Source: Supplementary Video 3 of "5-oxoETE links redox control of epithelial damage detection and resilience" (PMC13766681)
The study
The authors cut the tail fin tips of living, anaesthetised zebrafish larvae (2.5 to 3 days old), film white blood cells, and test genes of a lipid signalling pathway, among them dhrs7, which encodes a dehydrogenase-reductase enzyme, and hcar1-4, which encodes a receptor.

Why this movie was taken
It belongs to the macrophage part of the wounding experiments. Green: macrophages (mpeg1:eGFP), over a grey transmitted-light image. Two larvae are shown side by side; the panels are unlabelled. Most likely they compare a wild-type sibling with a dhrs7 mutant, probably wild type on the left, but the file caption states neither the gene nor the order. Spinning disc confocal, 10x objective. In the general protocol, larvae are cut and first filmed for 5 min in isotonic medium, which is then replaced for about 1 h of imaging; here the switch is probably to hypotonic medium, used to trigger the wound response. Printed clock 00:00 to 01:05, read as h:min, about 1 min per frame. Scale bar length not stated.

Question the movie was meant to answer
How do macrophages behave after tail fin wounding, and does this differ between the two larvae?

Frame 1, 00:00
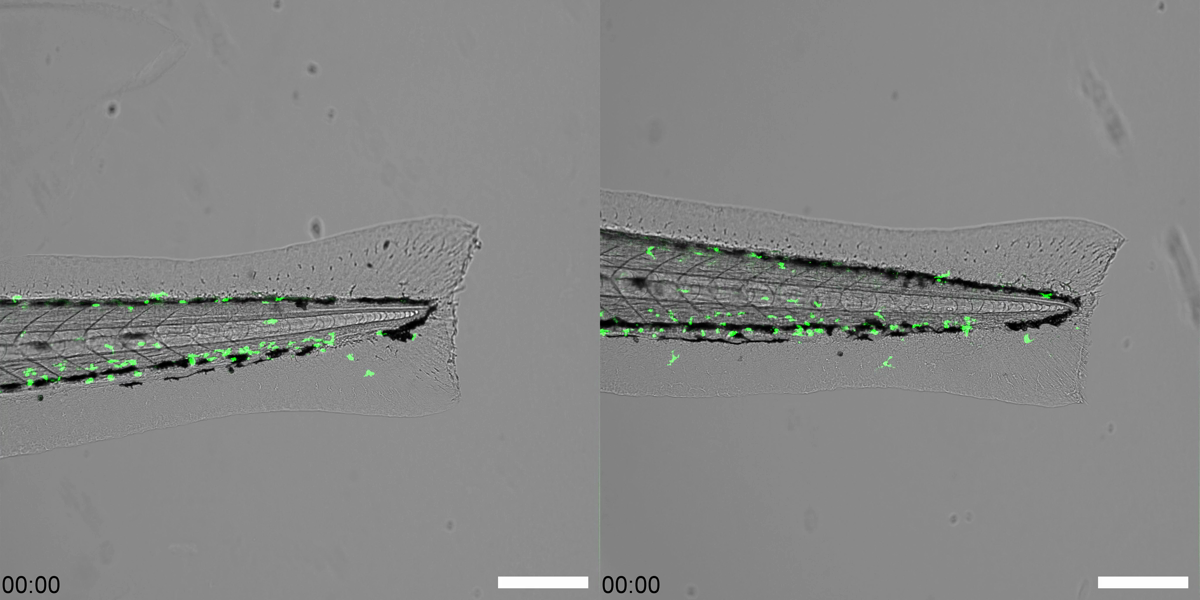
The larval tail is a simple arena for wound detection: a thin fin fold, two epithelial sheets around sparse mesenchyme, surrounds the notochord and muscle segments. mpeg1:eGFP marks macrophages, which patrol tissue and clear debris. In both larvae most lie along the ventral side of the trunk, around the tail vessels and caudal haematopoietic tissue, where blood cells form at this age. Fewer sit dorsally, and only a few occupy the ventral fin fold.

The cut has removed the fin tip close to the end of the notochord, leaving a ragged edge. Fish tissue is saltier than fresh water, so a breach normally lets water in. Other zebrafish work shows that the resulting cell and nuclear swelling activates cPLA2, releasing arachidonic acid that is converted into lipid signals, and that isotonic salt medium suppresses rapid leukocyte recruitment until hypotonic medium is restored (PMC12916771). The experiment probably asks whether dhrs7 loss alters the macrophage response.

Neither larva yet shows macrophages massed at the wound, but the left has more within reach. Two cells flank the pigment patch under its notochord tip, one on the side facing the cut, and two more sit in the ventral fin fold. The right has one compact cell below the notochord tip and two branched ones much farther forward in the ventral fin. All are probably residents. One frame cannot show whether any are migrating, and starting numbers already differ between fish.

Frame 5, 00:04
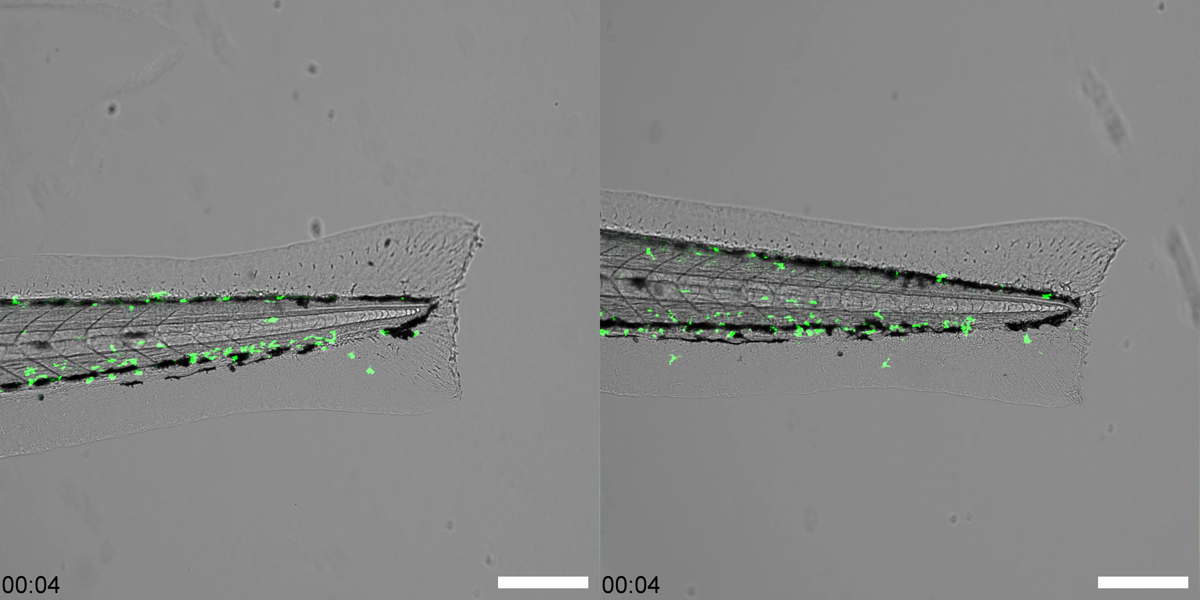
Over these four minutes the macrophages of both larvae stay at their posts. Cells along the ventral vessels and haematopoietic tissue keep essentially the same arrangement, and none of those in the ventral fin fold makes a clear advance toward the cut; in the left larva even the macrophage nearest the wound, beside the pigment under the notochord tip, holds its place. They are not inert: the more tailward of the two left ventral fin cells becomes slightly more compact, and the branched fin cells in the right larva modestly reshape their arms while their bodies stay put. This looks like local probing by actin-driven protrusions, without sustained directed migration.

The lull fits the probable isotonic period, when little osmotic swelling would be expected at the wound. It does not prove that the cue is absent, because macrophages generally respond more slowly than neutrophils and four minutes is short for them. The interval therefore serves as a baseline, with no visible difference in recruitment between the fish.

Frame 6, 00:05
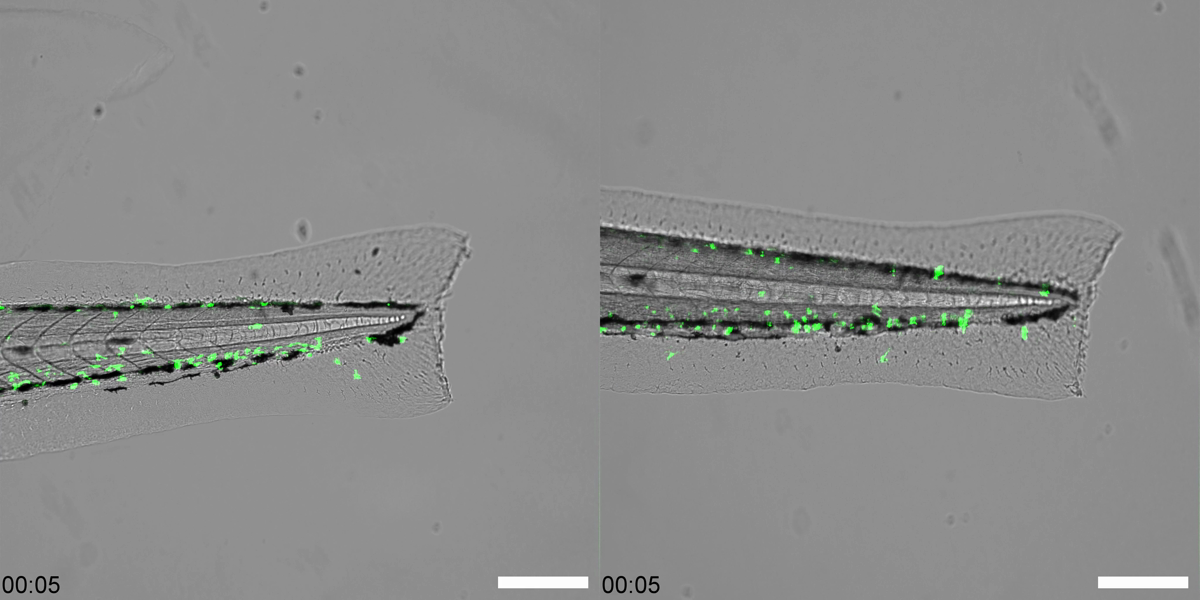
The macrophages of both larvae have not yet begun to move toward the wound; what moved in this minute is the animals themselves. In the left larva, notochord, pigment cells, fin edge and macrophages all shift together, so the two ventral fin macrophages keep their distance from the cut. This probably marks the medium exchange expected at about five minutes, with flow nudging the tail.

In the right larva the muscle blocks blur and some trunk macrophages dim or vanish, which fits a change in focus rather than cells leaving. Fin macrophages in both fish alter their outline slightly, including the branched cell farther back in the right fin, but refocusing could contribute.

If the new medium is hypotonic, water should now start entering through the breach and swelling cells near it, yet neither fin edge visibly swells. From here, movement must be judged against the notochord tip and wound edge.

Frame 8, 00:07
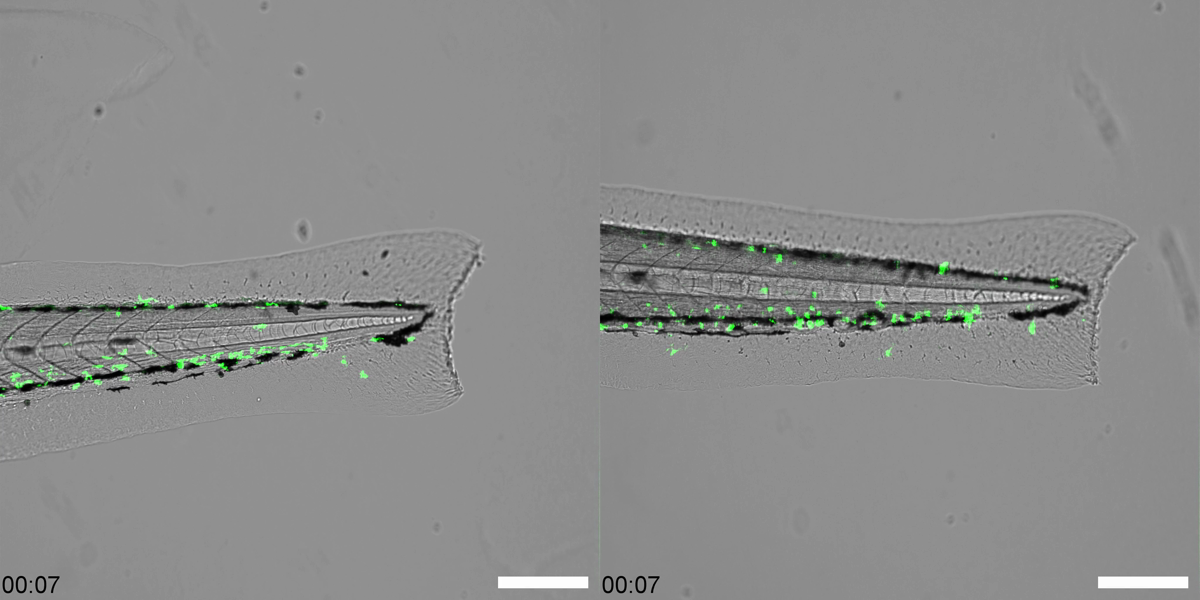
The wound margins have begun to draw together in both larvae, while their macrophages have not yet set out. Over these two minutes the dorsal and ventral corners of each cut fin move toward each other, shortening the edge by roughly a tenth, slightly more in the left larva, where creases already gather at the ventral corner. The fin farther forward narrows less, so this looks like local epithelial contraction, probably actomyosin-driven, though tilt or curling of the thin fin could add to it. In other zebrafish work, isotonic salt medium suppresses early breach closure and a return to hypotonic medium releases it (PMC12916771), so the timing supports a medium switch just before.

Both tails also extend slightly, the tip moving more than the trunk. Water uptake or simple straightening could explain that. Fin macrophages ride along with this movement and gain no ground on the wound; the branched cell midway along the right ventral fin becomes a little more compact. The epithelium thus appears to respond before macrophages do, similarly in both fish so far.

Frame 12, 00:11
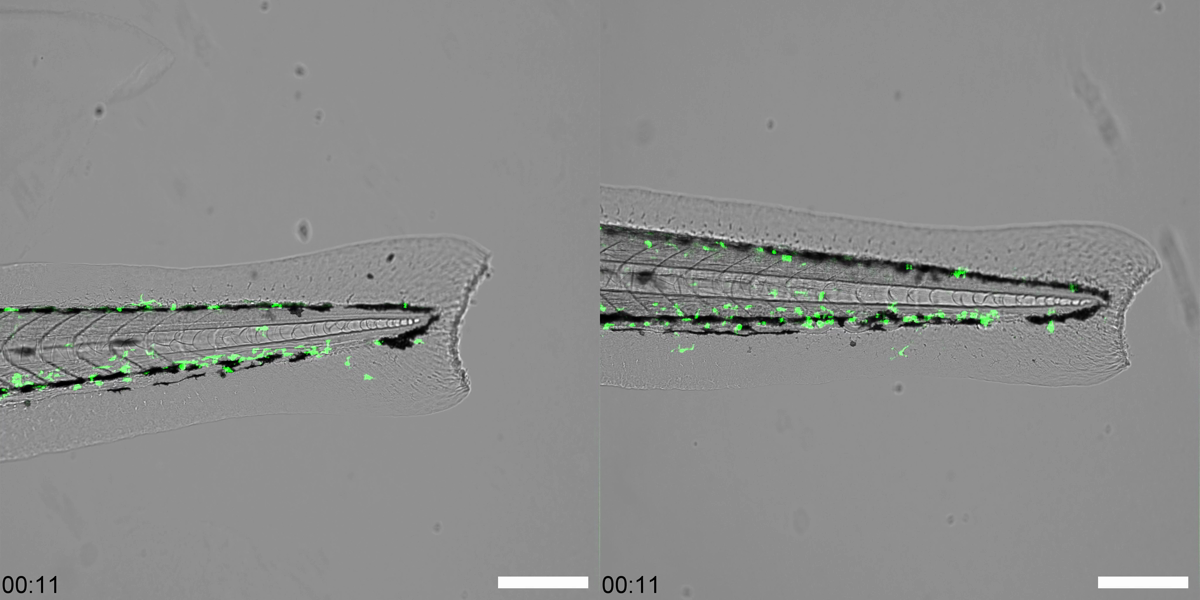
The wound epithelium is still contracting, now much faster in the right larva. There the cut edge loses roughly a third of its dorsal-to-ventral length in four minutes, its corners drawing inward while creases in the fin fold fan out from the ventral corner. The left edge shortens by about a tenth, with similar but finer creases at its ventral corner, so the two fish no longer match as they did earlier. In other zebrafish larvae the superficial epidermal layer contracts like a purse-string while basal cells crawl (PMC7721437), and the same probably happens here, although curling of the thin fin could exaggerate it. With one fish per side and differently shaped cuts, genotype cannot be credited.

The right tail also keeps lengthening or straightening, its displacement growing toward the tip.

Macrophages gain no clear ground beyond this tissue drift. The two branched cells farther back in the right ventral fin spread longer, thinner arms by 00:11, reversing the earlier compaction of the midway cell. They are probably probing, perhaps sensing a cue, but show no direction yet.

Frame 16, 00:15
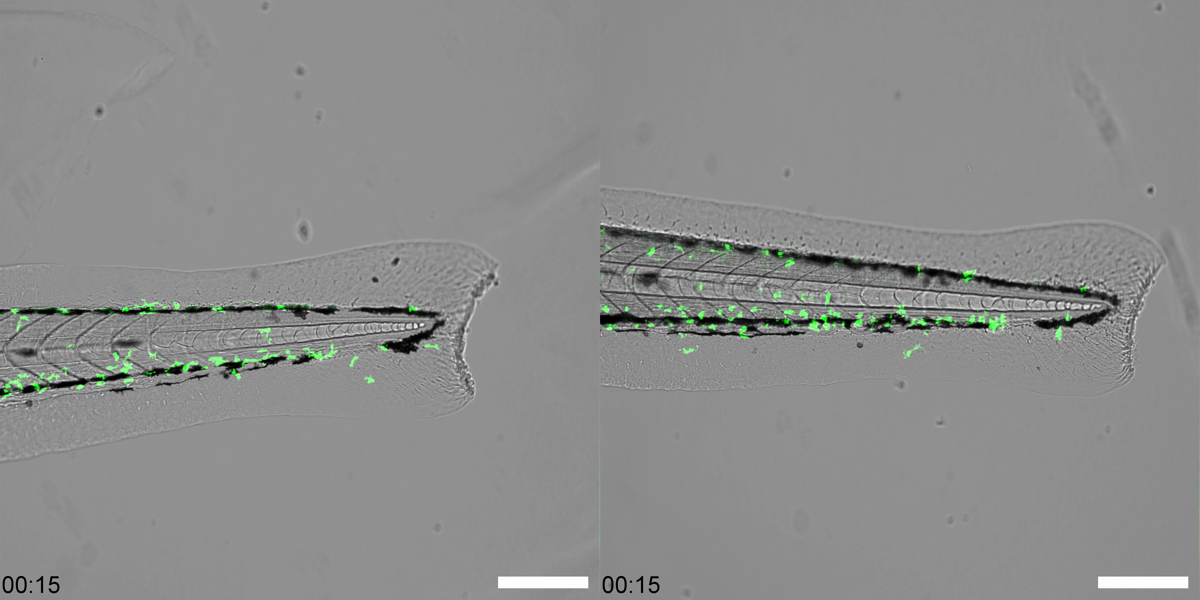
Macrophage recruitment begins in the left larva. From about 00:13 the cell beside the pigment under its notochord tip stretches into a thin streak aimed at the cut, its front covering over a third of the remaining fin by 00:15 while its body follows more slowly. It outpaces the slight extension of the tail, so this is polarised crawling, roughly eight minutes after the probable switch. The two ventral fin cells farther forward still only change shape. A dorsal macrophage within the pigment near the notochord tip becomes more visible, with little travel yet.

In the right larva no fin macrophage advances. The midway branched cell draws into a more elongated shape and then thickens again, and the compact cell below the notochord tip keeps its place.

Meanwhile the wound contraction turns over. The left edge is near its shortest, with creases radiating into the fin fold, as though tension at the margin is pulling on it. The right edge has already begun to lengthen again, regaining nearly a fifth of its 00:11 length as its corners move apart. Relaxing tension or a curled fin flattening could both explain that. A single left responder that started close to the cut cannot establish a recruitment difference.

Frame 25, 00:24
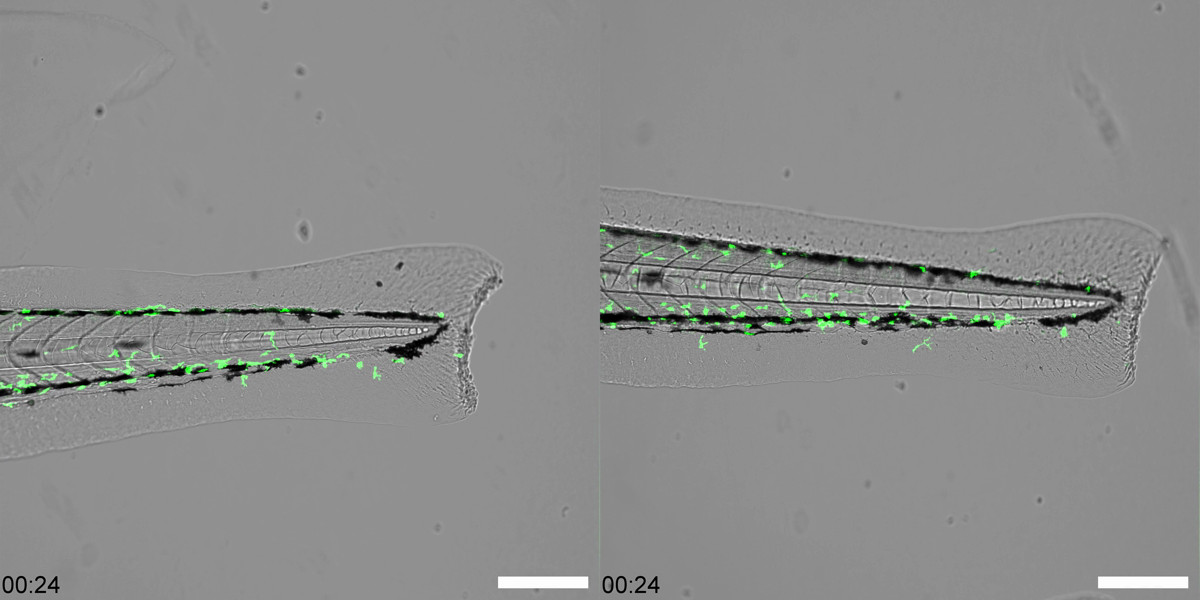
The left larva's first macrophage completes its crawl to the wound. The cell that set out from the pigment under the notochord tip advances steadily, about half of its body's travel coming before 00:20, and its front reaches the margin by about 00:23. A dorsal macrophage emerges from the pigment and covers a similar distance toward the notochord tip, so a second cell is clearly crawling. A third, at the forward edge of the pigment patch, starts tailward along its ventral border after about 00:18. The two ventral fin cells mostly reshape.

In the right larva, the compact cell below the notochord tip only keeps pace with the tissue. The midway branched cell spreads forked arms, while the most anterior fin cell turns upright and shifts slightly tailward.

Both cut edges are now lengthening, the left slightly and the right by nearly a fifth, so contraction has given way to re-spreading as crawling builds. This moves the corners apart rather than the edge toward the cells, so it cannot account for the left cells' gain. A diffusible attractant, possibly lipid-derived, could guide them, but proximity matters too, and the responders are those that began nearest the cut.

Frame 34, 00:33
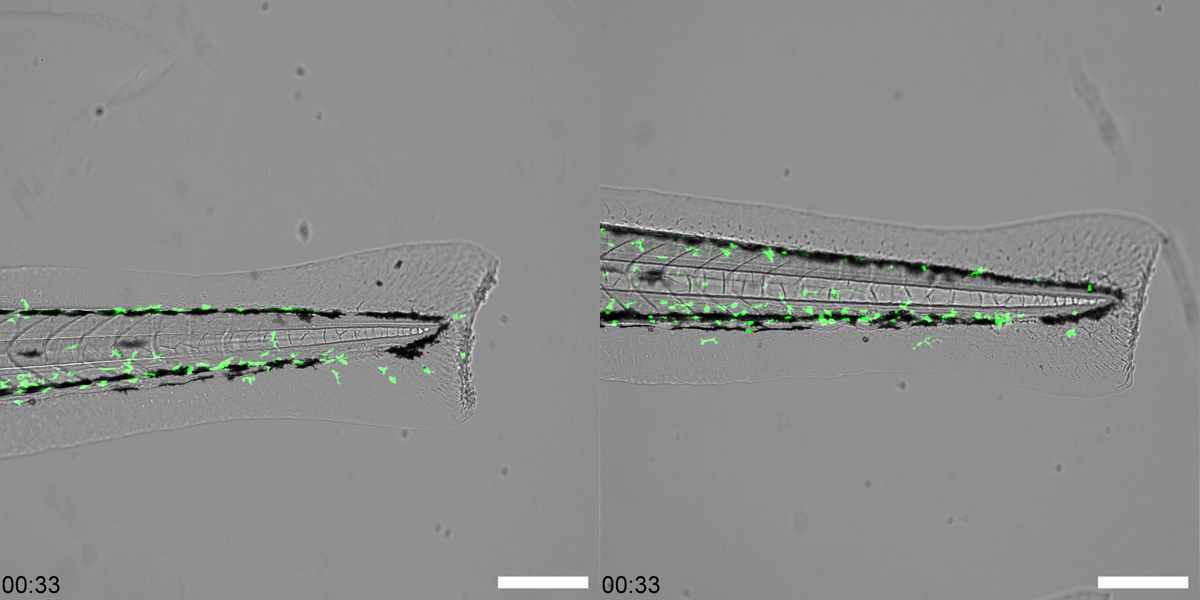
Recruitment in the left larva now spreads from the nearest macrophages to those behind them. The two ventral fin cells that had mostly been reshaping crawl tailward. The cell that started at the forward edge of the pigment patch passes beneath it and covers nearly half of its remaining distance to the cut. The dorsal macrophage rounds the notochord tip and stretches toward the margin. The first responder stays at the wound edge, so it has probably reached its target.

In the right larva, the compact cell is carried only by the tissue until about 00:27 and then begins a small advance of its own. The most anterior fin cell flattens from upright to lengthwise with little net travel, and the midway branched cell stays in place, so these cells remain motile but move little toward the wound.

Both wound edges go on lengthening gently from corner to corner, without the margin drawing back toward the cells, so tissue movement cannot explain the left cells' gain. A spreading attractant would fit, as would delayed activation of individual cells. The contrast is now clearer, but more left cells started near the cut, and genotype remains unproven.

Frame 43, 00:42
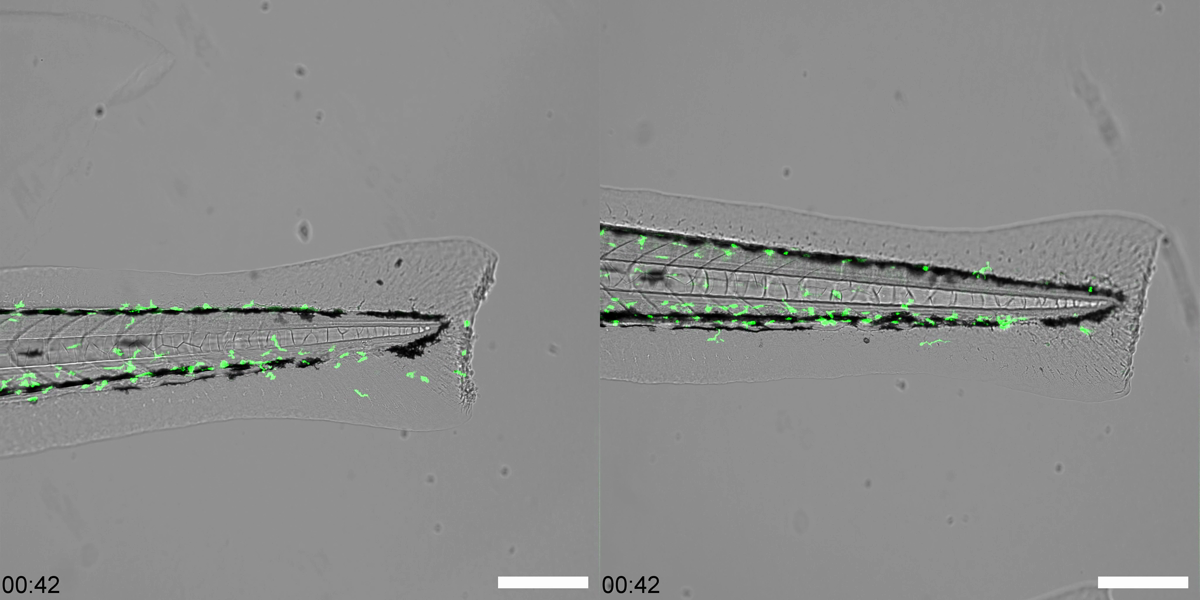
The left larva's macrophages now move from approach to arrival and retention at the wound. The dorsal cell draws its extension in and rounds up beside the edge beyond the notochord tip by about 00:37. The cell that had passed beneath the pigment stretches lengthwise, crosses the remaining fin and reaches the margin between 00:40 and 00:42. With the first responder still in place, three macrophages now line the cut. That cell's long stay favours retention, perhaps because the attractant peaks there or debris engages it, though no engulfment can be resolved.

The two ventral fin cells follow, while a cell farther forward crawls obliquely tailward into the ventral fin. Others near the rear of the ventral vessels also edge tailward, suggesting that the cue's reach is widening or that slower cells are becoming active.

In the right larva, the compact cell keeps crawling tailward and up toward the pigment under the notochord tip, gaining about a fifth of its distance to the cut, and the midway branched cell elongates with a small tailward gain. These macrophages can therefore crawl, but none reaches the cut. Weaker guidance could explain this, as could fewer cells starting nearby. The wound edge keeps re-spreading in both fish, and the right one is back to about its starting length.

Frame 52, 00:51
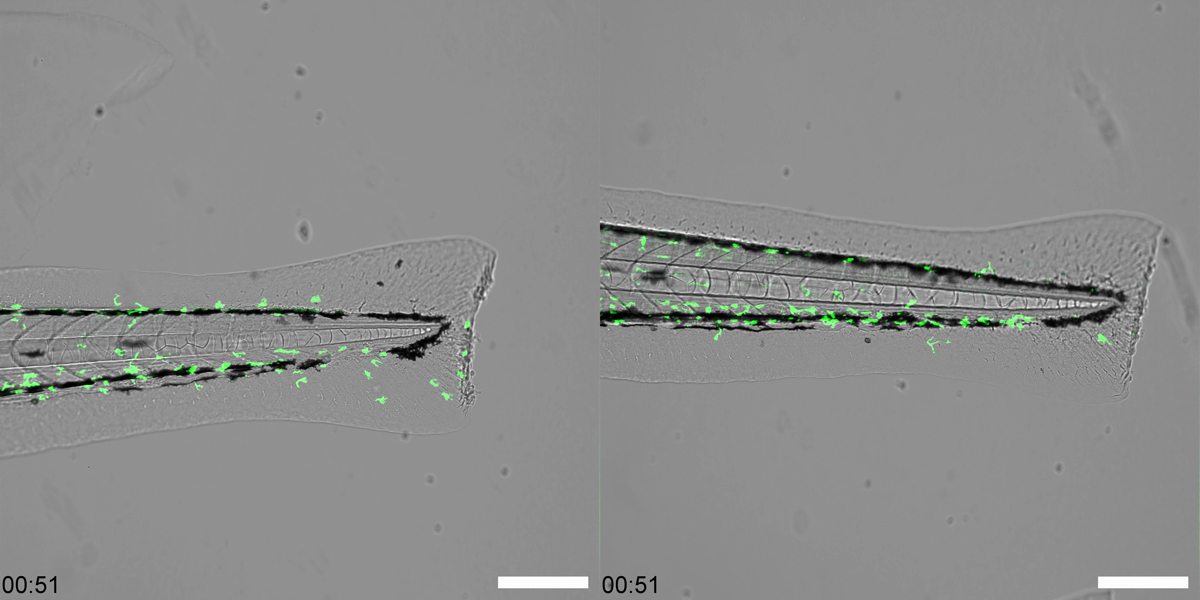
In the left larva, recruitment to the wound is now fed from a wider pool. The three macrophages at the cut stay put, which strengthens the case for retention. The two followers keep crawling, veering toward the ventral part of the margin; the leader stops just short of it and the other has covered nearly half of its remaining distance. The cell farther forward continues tailward. From about 00:45, more macrophages leave the rear of the ventral vessels and drop into the ventral fin. Several dorsal cells also bulge or move out into the dorsal fin, with little tailward travel, so they may be mobilised without yet being guided.

In the right larva, the compact cell turns away from the pigment and covers over a third of its remaining distance to the cut, at a pace close to that of the left larva's crawling cells. This weakens the idea of a general crawling defect. The midway branched cell mostly reshapes in place, and the most anterior fin cell draws up against the ventral vessels, out of the fin. The fish thus differ mainly in how many cells respond and when, which could reflect weaker signalling or simply fewer cells starting nearby. Both wound edges are now back to roughly their starting length, so the early contraction was transient.

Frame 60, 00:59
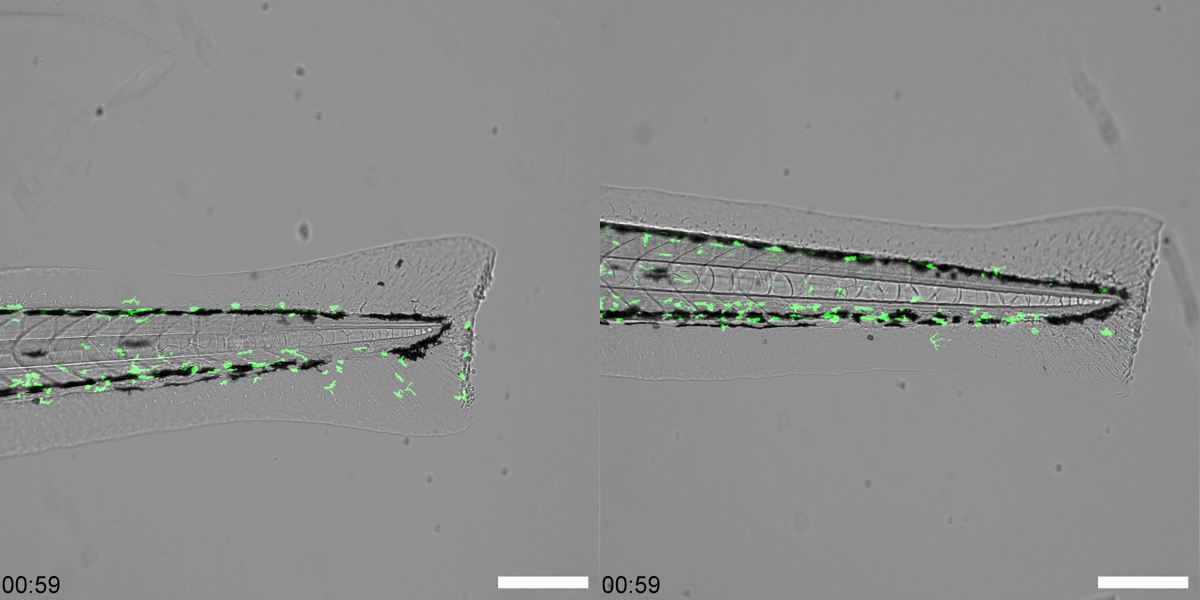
The left larva's wound is now retaining a second wave of macrophages. The two followers reach the margin near its ventral corner by about 00:55 and bunch there, while earlier arrivals stay along the cut. Behind them, the forward cell and another from the rear ventral vessels crawl tailward, drawing close together with spread arms. More cells drop into the fin farther forward. Dorsal macrophages return toward the pigment stripe, but some creep tailward along it, so my earlier view of them as unguided now looks too strong.

In the right larva, the compact cell's run has stalled short of the cut, suggesting weak or fluctuating guidance, or a local obstacle. The midway branched cell stays put. One macrophage emerges beneath the rear ventral vessels after about 00:54, and a dorsal cell edges tailward, so mobilisation continues late and sparsely. The right pigment becomes patchier, perhaps through melanosome aggregation or focus, which could unmask trunk macrophages; apparent increases there need not be new cells.

